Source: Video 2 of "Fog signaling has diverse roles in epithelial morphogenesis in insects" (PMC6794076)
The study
The authors examine the Fog pathway, known from Drosophila as a regulator of epithelial cell shape, in embryos of the beetle Tribolium castaneum. They knock down pathway genes by RNAi and compare live and fixed embryos with controls. Tc-cta encodes the beetle version of Concertina, the G-protein alpha subunit (Gα12/13) that acts inside the cell downstream of the Fog receptor.

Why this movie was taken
It compares early development with and without Tc-cta knockdown. Two embryos are shown: wildtype above, Tc-cta RNAi below (labelled). The paper describes this knockdown as parental RNAi, in which the mother is injected with double-stranded RNA. Both embryos carry the LifeAct-GFP transgene (green), which marks filamentous actin and so outlines cells. Each panel is a maximum intensity projection of one egg hemisphere, anterior left, ventral down. The printed clock runs from 0 to 400 min; no scale bar is visible in the frames supplied. Imaging was at room temperature.

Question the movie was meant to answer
How do the cells and tissues of the early embryo move and change shape over time, and does this differ when Tc-cta is knocked down?

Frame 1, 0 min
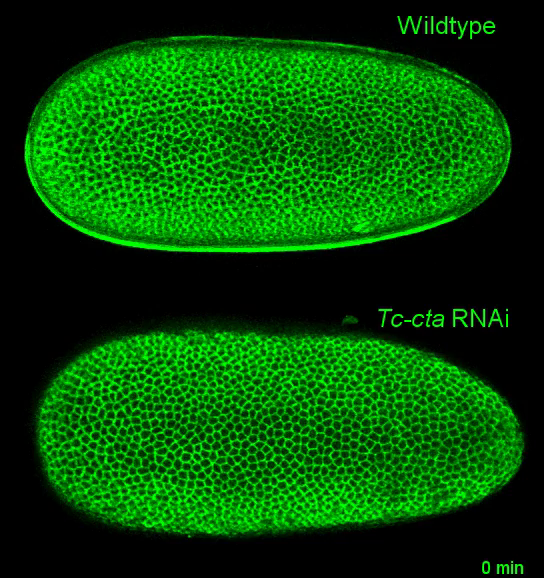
Each egg is wrapped in a blastoderm, a single sheet of cells or forming cells over the yolk. LifeAct-GFP shows filamentous actin concentrated at the cell borders, where, together with myosin, it can generate tension. From other work on *Tribolium*, anterior-dorsal cells become serosa, which flattens and spreads to enclose the embryo, while the remaining cells condense into the germ rudiment, which folds inward at the posterior and internalises ventral mesoderm. In *Drosophila*, secreted Fog acts through G-protein-coupled receptors and Concertina to activate RhoGEF2, Rho and myosin II, constricting cell apices. Maternal dsRNA should deplete Tc-cta in the eggs, so the comparison asks which of these shape changes need that relay.

Both embryos are still at a uniform blastoderm stage: small, closely packed polygonal outlines cover the surface from pole to pole, with no widened serosal territory, fold or pit. Tc-cta knockdown has therefore not prevented a continuous actin network from forming. Wildtype outlines look somewhat thicker and less regular than the neat, near-hexagonal RNAi ones, but a small difference in stage or focal depth could explain this. A surface projection also cannot show whether the cells have closed off basally from the yolk.

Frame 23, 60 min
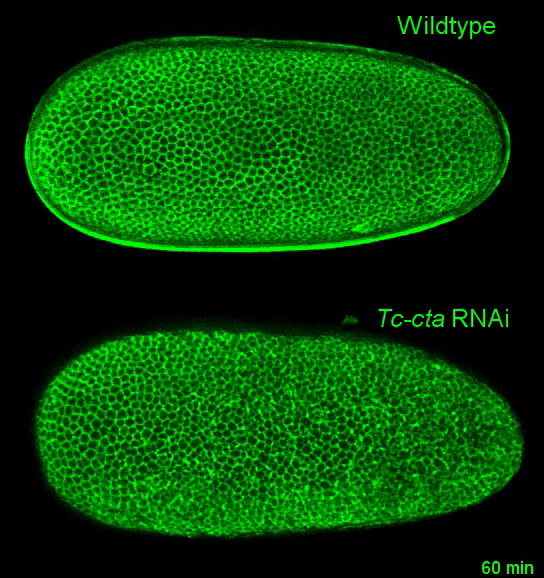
In the Tc-cta RNAi embryo, cells of the middle and posterior blastoderm are rapidly remodelling their actin cortex. Their outlines stay largely regular to about 40 min, when they begin to blur ventrally and posteriorly. By 60 min bright, short actin segments and uneven cells fill this region, while anterior cells keep their honeycomb. One likely cause is mitosis, because dividing cells round up and build new borders. In other *Tribolium* work, germ-rudiment cells keep dividing while presumptive serosal cells stop, which would suit this regional split. Without a chromatin marker, weakened cortex or adhesion caused by losing Tc-cta remains possible; recovery of the honeycomb would favour division.

The wildtype sheet instead becomes more orderly: its borders thin and straighten, and posterior outlines now look finer than mid-anterior ones. Its initial irregularity was therefore temporary, supporting a stage offset between the embryos. Neither shows a clear fold, and the wildtype posterior has at most drawn back slightly from the eggshell.

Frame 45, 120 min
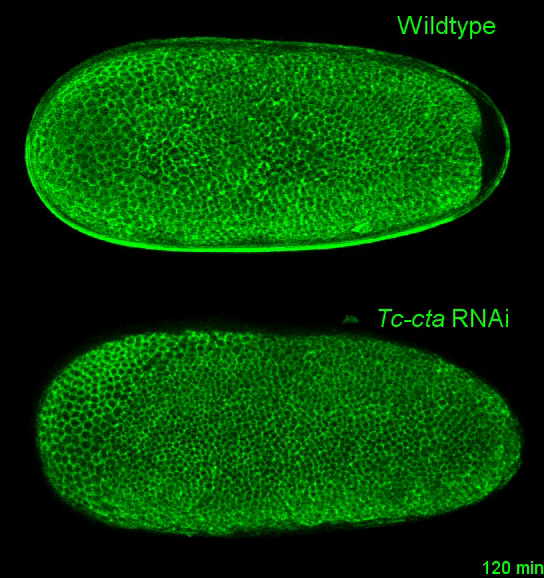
The wildtype posterior blastoderm is beginning to fold inward. Its pole draws away from the eggshell and flattens by about 80 min, retracting further on the dorsal side. By 120 min the flat face has a notch, and nearby cells look crowded and stretched toward it. In other *Tribolium* work, this indentation starts germ-rudiment invagination and amniotic folding; apical actomyosin constriction, relayed through Concertina, is a plausible driver, though apical areas at the notch cannot be resolved here.

In the Tc-cta RNAi embryo, the middle and posterior cells regain a honeycomb, now with smaller cells, which favours division over lasting cortical failure. Larger anterior cells mark the likely serosa, so regional specification seems intact. Yet its posterior stays rounded, without flattening or a notch. Wildtype mid-trunk cells only now show similar patchy actin, so the RNAi embryo seems ahead in its division cycle, and simple delay explains its missing fold poorly, although this is one embryo of each kind.

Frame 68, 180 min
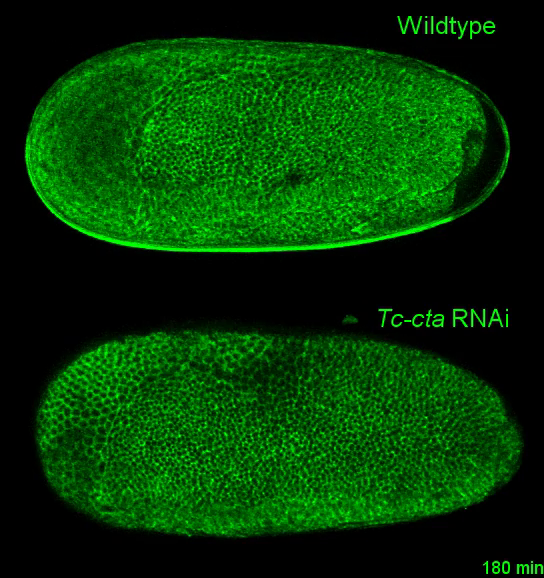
The wildtype posterior continues to fold while the presumptive serosa flattens. From about 140 min its posterior face becomes asymmetric, and by 180 min the dorsal lip extends back toward the pole while the ventral side withdraws behind a sharp, curved edge. Dorsal tissue is probably rolling over the pole as the posterior amniotic fold; the crease running forward along the ventral side may be this fold's rim or early mesoderm furrowing. Anterior outlines fade as a sharp border appears against the condensed germ rudiment, fitting cuboidal cells becoming squamous. The trunk's patchy actin resolves into fine cells, again favouring division.

The Tc-cta RNAi embryo also forms a serosa–germ rudiment border, so these territories are still distinguished, but its serosa changes unevenly. Cells just ahead of the head gradually lose their strong outlines by 180 min, probably beginning to flatten, while anterior-dorsal cells stay compact. Its posterior has only a shallow dent. Behind the dorsal serosal border, a wedge of germ-rudiment cells dims from about 160 min and its outlines widen. The egg outline does not sink there, so local stretching and thinning is more likely than buckling.

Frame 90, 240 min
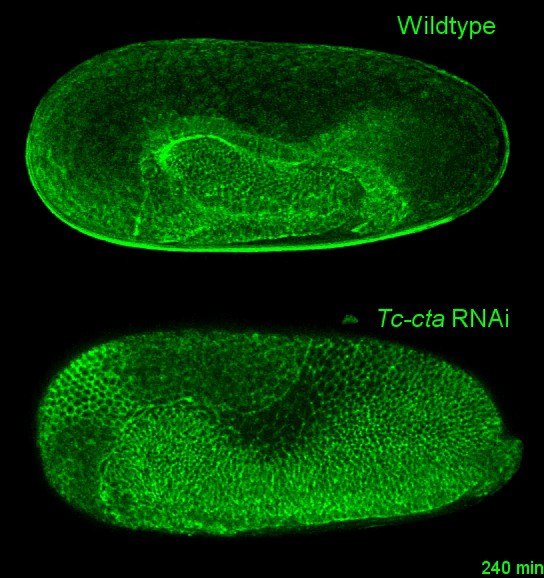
The wildtype embryo is now being covered as its germ rudiment condenses ventrally. By 200 min dorsal tissue has rolled over the posterior pole, with actin-rich cells converging where it meets the receding ventral lip, so the crease seen at 180 min was more likely the fold's rim than mesoderm furrowing. By 220 min stretched, faint serosal cells occupy the dorsal and posterior surface, and by 240 min a rim can be traced around most of a ventral opening. Germ-rudiment tissue shows dimly beyond the rim at the head and posterior, already covered. Actin is strongest along parts of this rim, perhaps a contractile edge helping to close the serosal window.

The Tc-cta RNAi germ rudiment also narrows ventrally and rounds its head end, so condensation proceeds without a comparable posterior fold. Its posterior cells stay exposed, drawing back slightly dorsal to a small knob left at the pole. Its serosa thins unevenly: a dorsal patch joins the patch ahead of the head in losing strong outlines, while an anterior-dorsal cap stays compact. The dim wedge behind the dorsal border grows and its cells enlarge, probably stretched between the condensing rudiment and the serosa. Concertina thus seems to promote coordinated serosal spreading and posterior folding, rather than all tissue movement.

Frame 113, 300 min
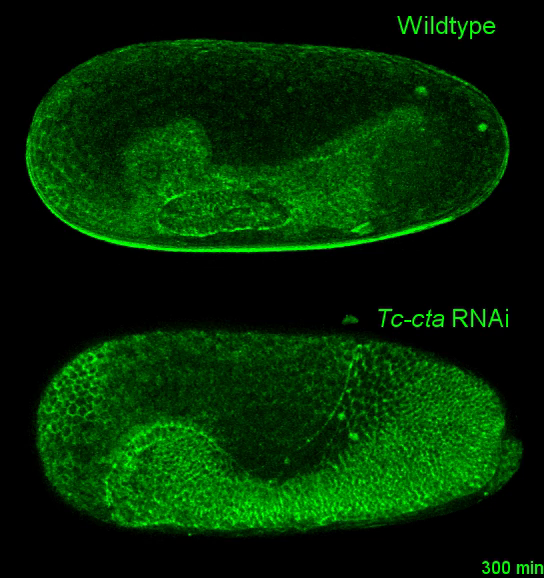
The wildtype serosa is closing over the ventral side of the embryo. The actin-lined rim moves mainly from the dorsal and posterior sides, and its opening becomes a clear oval beneath the head and anterior trunk, shortening from about 38% of egg length at 260 min to 25% at 300 min. Rim contraction and serosal spreading probably act together: other Tribolium work finds myosin in this rim (PMC7645651), though LifeAct alone cannot show tension. A rounded head lobe and a long posterior germ band show dimly beyond the opening, now covered. A lengthwise line in the opening near 260 min could be a ventral furrow or an inner fold edge.

The Tc-cta RNAi serosa also expands, its actin-rich border sweeping posteriorly across the dorsal side from about 56% to 66% of egg length, but it does not cover the germ rudiment. Head and trunk cells remain exposed, bent around the thinned dorsal tissue. The posterior dent dorsal to the knob deepens to only about 4% of egg length near 260 min and does not roll inward. Anterior-cap cells enlarge somewhat yet keep strong outlines. Border movement therefore persists without the posterior fold, and delay alone looks increasingly unlikely.

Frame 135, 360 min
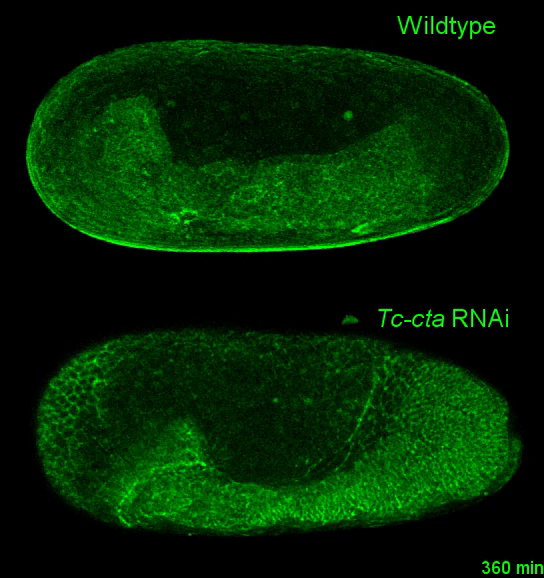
The wildtype serosa is completing, or nearly completing, its closure over the embryo. The window shrinks mainly from its posterior end, leaving a small scalloped opening under the head by 340 min and an actin-rich knot of a few converging borders by 360 min. This fits a contracting rim, possibly purse-string-like, although the final seal is not resolved. The germ band, now beneath the serosa, shows dimly with its head lobe shifted anteriorly and dorsally.

The Tc-cta RNAi embryo now folds at its head. Between 300 and 320 min, the actin-rich rim leaves the head margin and slides ventrally over the head lobe, whose covered cells become blurred; it then advances slowly. Serosal covering can therefore begin anteriorly despite the knockdown, perhaps pulled by the rim, although residual Tc-cta could contribute. The dorsal border creeps posteriorly, but trunk and posterior cells stay exposed and the pole barely indents. The strongest defect thus remains posterior infolding, rather than all amniotic folding.

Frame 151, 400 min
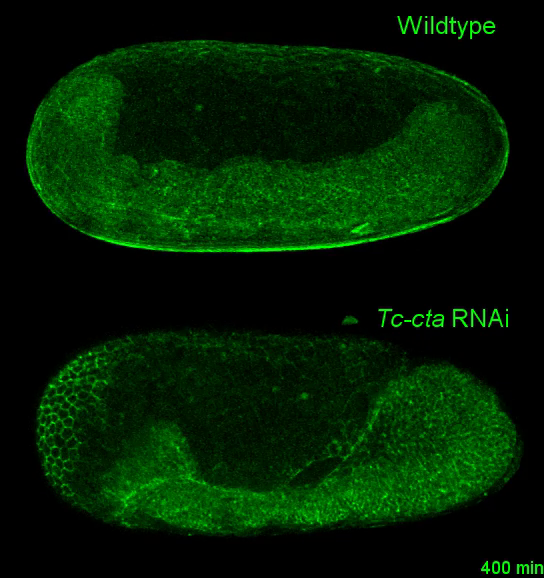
The wildtype serosa appears to have sealed. The actin-rich knot breaks into short streaks by 380 min and only faint lines remain at 400 min, fitting disassembly of a contractile rim once its edges meet. Beneath, the germ band lengthens: its head lobe shifts toward the anterior pole and dorsally while its tail curls dorsally at the posterior. Convergent extension may contribute, but cells cannot be tracked through the serosa. The germ band's inner edge becomes scalloped, possibly early segmental bulging or contact with yolk.

The *Tc-cta* RNAi serosa remains open. Its dorsal border, now at about three-quarters of egg length, cuts a step into the egg outline, and the uncovered posterior bulges behind it, suggesting that the rim constricts tissue that has not folded inward. The polar dent smooths out as posterior tissue fills the pole again, so it never progressed into a fold, although an abortive invagination is possible. The wedge of enlarged cells has narrowed to a dark slit beside the border; whether this is very thin tissue, a fold or a tear is unclear. Anterior-cap cells keep a crisp honeycomb, whereas the dorsal serosa is thin, so spreading stays uneven. This embryo thus supports a need for Concertina in coordinated posterior infolding and full serosal closure.

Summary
The beetle blastoderm divides into a spreading serosa and a condensing germ rudiment, which must fold inward for the serosa to cover it. LifeAct-GFP shows similar actin-outlined sheets in both embryos at 0 min. By 120 min both have larger anterior cells, probably presumptive serosa, and smaller trunk cells, but only the wildtype posterior is flattened and indented. Wildtype dorsal tissue rolls over the pole from about 140 to 200 min while serosal cells flatten. An actin-rich rim borders a ventral window by 240 min, shrinks to an oval by 300 min and appears sealed by 400 min, leaving an elongating germ band beneath the serosa.

In Tc-cta RNAi, the rudiment still condenses and the serosal border moves posteriorly, but a shallow polar dent, deepest near 260 min, fills again without becoming a deep fold. The head is partly covered from about 300–320 min. At 400 min the posterior remains exposed and bulges behind the border. Concertina probably supports this folding through Rho–myosin contractility, as known from *Drosophila*; myosin is not shown here.

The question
The movie answers partly. It clearly shows that these two embryos differ: wildtype combines posterior infolding, serosal flattening and window closure, whereas the knockdown retains regional differences, condensation and border movement but lacks deep posterior folding and closure. The 120 min frame shows the first folding difference, 240 and 300 min show uneven serosal spreading and exposed germ rudiment, and 400 min shows the failed outcome. Simple delay is unlikely because other movements proceed and the knockdown's trunk divides about an hour earlier on the clock than the wildtype's. A second Tc-cta RNAi embryo in the paper's Video 7 also leaves its posterior exposed behind a shallow dent, but one hemisphere per embryo and no measure of knockdown leave penetrance uncertain. Apical constriction, mesoderm internalisation and basal cell closure cannot be judged from these projections.

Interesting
1. The knockdown head becomes covered although the posterior does not (300–400 min). Anterior folding may depend less on Concertina and more on rim tension, or residual Tc-cta may suffice. The difference is clear, its cause uncertain; graded knockdown with transcript measurement, plus laser cuts of the rim, would separate these.

2. Knockdown serosa thins ahead of the head (by 180 min) and dorsally (by 240 min) while an anterior cap keeps a crisp honeycomb to 400 min. Flattening may need Concertina locally, or the cap may simply escape the pull of the condensing rudiment. I am confident of the pattern, not the cause; mosaic knockdown, cell tracking and cross-sections would help.

3. A wedge of dim, enlarging cells lies behind the knockdown's dorsal border from about 160–180 min and narrows to a dark slit as the border indents the egg outline (380–400 min). These cells could be stretched between rim and rudiment. They occupy territory classically called presumptive amnion, although later fate mapping assigns most such cells to the embryo (PMC6047830). The slit could be thin tissue, a fold or a tear. This is tentative; fate markers, myosin imaging and membrane-labelled sections could test it.

